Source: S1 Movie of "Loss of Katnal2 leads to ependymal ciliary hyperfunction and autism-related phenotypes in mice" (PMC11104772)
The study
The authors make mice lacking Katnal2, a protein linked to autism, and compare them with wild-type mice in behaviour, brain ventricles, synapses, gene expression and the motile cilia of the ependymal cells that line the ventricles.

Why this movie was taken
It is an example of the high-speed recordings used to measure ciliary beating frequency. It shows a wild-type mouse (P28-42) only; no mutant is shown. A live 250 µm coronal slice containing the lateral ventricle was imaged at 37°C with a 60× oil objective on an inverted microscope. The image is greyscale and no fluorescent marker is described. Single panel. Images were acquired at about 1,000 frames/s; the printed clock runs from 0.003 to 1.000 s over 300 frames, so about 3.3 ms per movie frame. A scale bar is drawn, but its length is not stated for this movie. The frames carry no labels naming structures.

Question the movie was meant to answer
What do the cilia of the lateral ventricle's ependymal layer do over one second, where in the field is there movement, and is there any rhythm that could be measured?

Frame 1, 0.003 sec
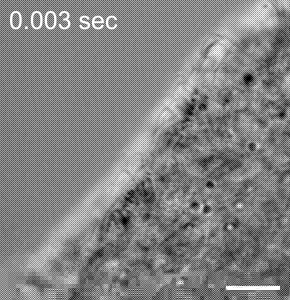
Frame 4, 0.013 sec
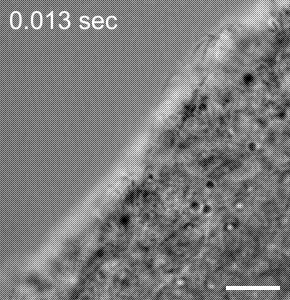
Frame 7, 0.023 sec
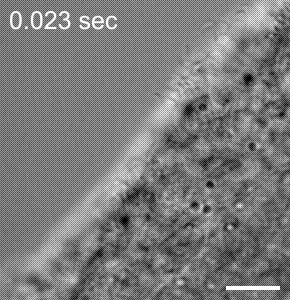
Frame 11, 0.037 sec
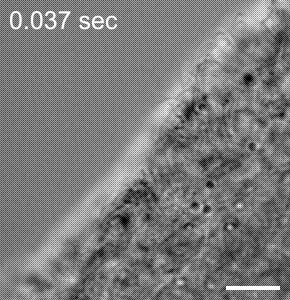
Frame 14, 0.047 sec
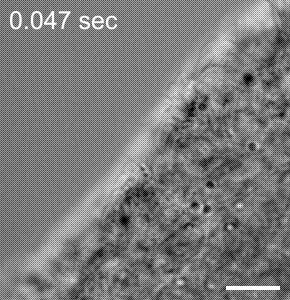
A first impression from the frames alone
Mid-wall mark recurs irregularly and seems to skip beats. Seen: in the kymograph the dark mark at the cell edge returns at spacings from roughly 12 to 30 movie frames. Wide gaps fall near frames 105-135 and 222-250, and several other spacings are 15-21 frames. Inference: two overlapping groups at different rates, as the summary proposes, would crowd and separate the marks. The widest gaps would also fit a group that drops a beat, or bends out of the focal plane for one cycle. A real missed beat in a wild-type tuft would matter, because an averaged beat frequency would read it simply as a slower rate. The 17-18 Hz component there could be a genuine slow cell or the product of such skips.

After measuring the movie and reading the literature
Apparent skipped cilia beats come from the line
A mark that seemed to skip beats on one line of pixels is best read as two neighbouring groups of brain-ventricle cilia beating about 18 and 23 times a second, and beats missing from the line can be seen a few pixels away.

The first reader saw a dark mark return irregularly on one kymograph line and asked whether wild-type cilia drop beats. What counts against my answer comes first. Neither group here keeps strict time: a regular train fitted to one half of the record predicted the other half in only 1 of 4 tests. Two trains explain the marks only modestly better than chance (17 of 20 within two frames, p=0.019; 18 of 20 within three, p=0.11). One filtered measure of the slow spot does have a 31-frame gap. Other focal planes and sparse labelling, which the reader asked for, cannot be tested.

The irregular line is real: 20 marks, 5 to 23 frames apart, without drift or splicing. But the column runs between two beating spots about ten pixels apart, one at 17.8 Hz and one at 22.5 Hz. Each rate recurs in both halves of the second. The slow rhythm also appears at 17.9-18.2 Hz in a streak up the wall that was not used to pick the events. That streak is phase-locked to the 18 base events (R up to 0.86, matched by 0 of 259 time shifts). So the slow component has its own place, and is not easily a by-product of skips.

The two longest gaps on the line each hold a slow-group beat, at frames 122 and 257, visible at about x=151-153. The 31-frame gap likewise contains visible events at 106 and 122, and the streak peaks at 107 and 121. The longest picked slow interval is 1.36 times the mean, where a dropped beat would give about two. Erasing a beat from the pixels opened a clear gap in 12 of 14 trials.

Seen: two rates in two places, and beats beside the line in both long gaps. Inferred: that these are two cells or tufts. Untested: why the stroke's path and timing vary. The claim covers these two groups in one movie.

The paper pools Fourier frequencies from small ROIs, and the spread in Fig 3I covers both rates; it does not discuss single beats in what I read. Different rates within mouse lateral ventricle (PMC5651853) and stable frequency patches in zebrafish (PMC9940908) are already in print. The finding is ordinary. Its use is a caution: one kymograph column is a poor beat counter where groups overlap.

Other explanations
1. A real dropped beat in the slow group (about 5%). For: the 31-frame component gap. Against: beats at 106 and 122 within it, no streak gap above 25 frames, and deletions usually detected.

2. Focal-plane excursions as the cause of the skips (about 4%). For: contrast varies. Against: beats in both gaps are visible in the same plane. Needs other planes; cannot be run.

3. One irregular group, no second rhythm (about 3%). Against: separate 17.8 and 22.5 Hz spots, present in both halves. For: a strict train does not extrapolate.

4. Timing set by the fast neighbour. A post-hoc correlation of -0.60 did not hold against the separately measured fast base (R2 0.15, p=0.32, 17 intervals). Weak coupling is not excluded. This would explain the jitter, not the skips.

5. Frame-clock or compression artefact (about 3%). Against: the upper 25.4 Hz spot runs at 11-13 frame intervals on the same clock.

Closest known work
Nearest: PMC9940908 (passages opened): zebrafish nose and adult brain; beat frequency is heterogeneous, in patches stable over time, and one cell's cilia match their patch. Same: neighbouring groups at different rates. Differs: species and tissue.

PMC5651853 (passages opened): mouse lateral ventricle; remarkable variation in ependymal beat frequency, classes >60, 30-60 and <30 Hz. Same tissue; our rates all fall in the slowest class; the passages do not treat skipped beats.

PMC3555703 (passages opened): rat ependyma, frequency by timing 5, 10 or 15 cycles of single cilia. Differs: no overlap analysis.

PMC3607980 (passages opened): ciliaFA, pixel-intensity FFT with a frequency histogram by ROI.

PMC3973360 (passages opened): stochastic phase slips in Chlamydomonas flagella; an analogue, not shown here.

Left as new: nothing beyond one local example of overlap misleading a single-line kymograph.

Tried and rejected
Whole-patch darkest-pixel timing mixed both groups. Template matching was unstable for the slow group and poor on the 25.4 Hz control. Cycle counts alone are not specific: filtered empty lumen gives 17-18 cycles. The on/off-beat test is in-sample, and its held-out form failed 3 of 4 times. The streak darkness test gave 18/18 above the trace median but used a 3-frame maximum, which is biased upward, and was borderline against shifts (p=0.035-0.053). Two-component loop counting did not track the cycles in most regions. Slow events were picked partly by eye. The coupling correlation was dropped.

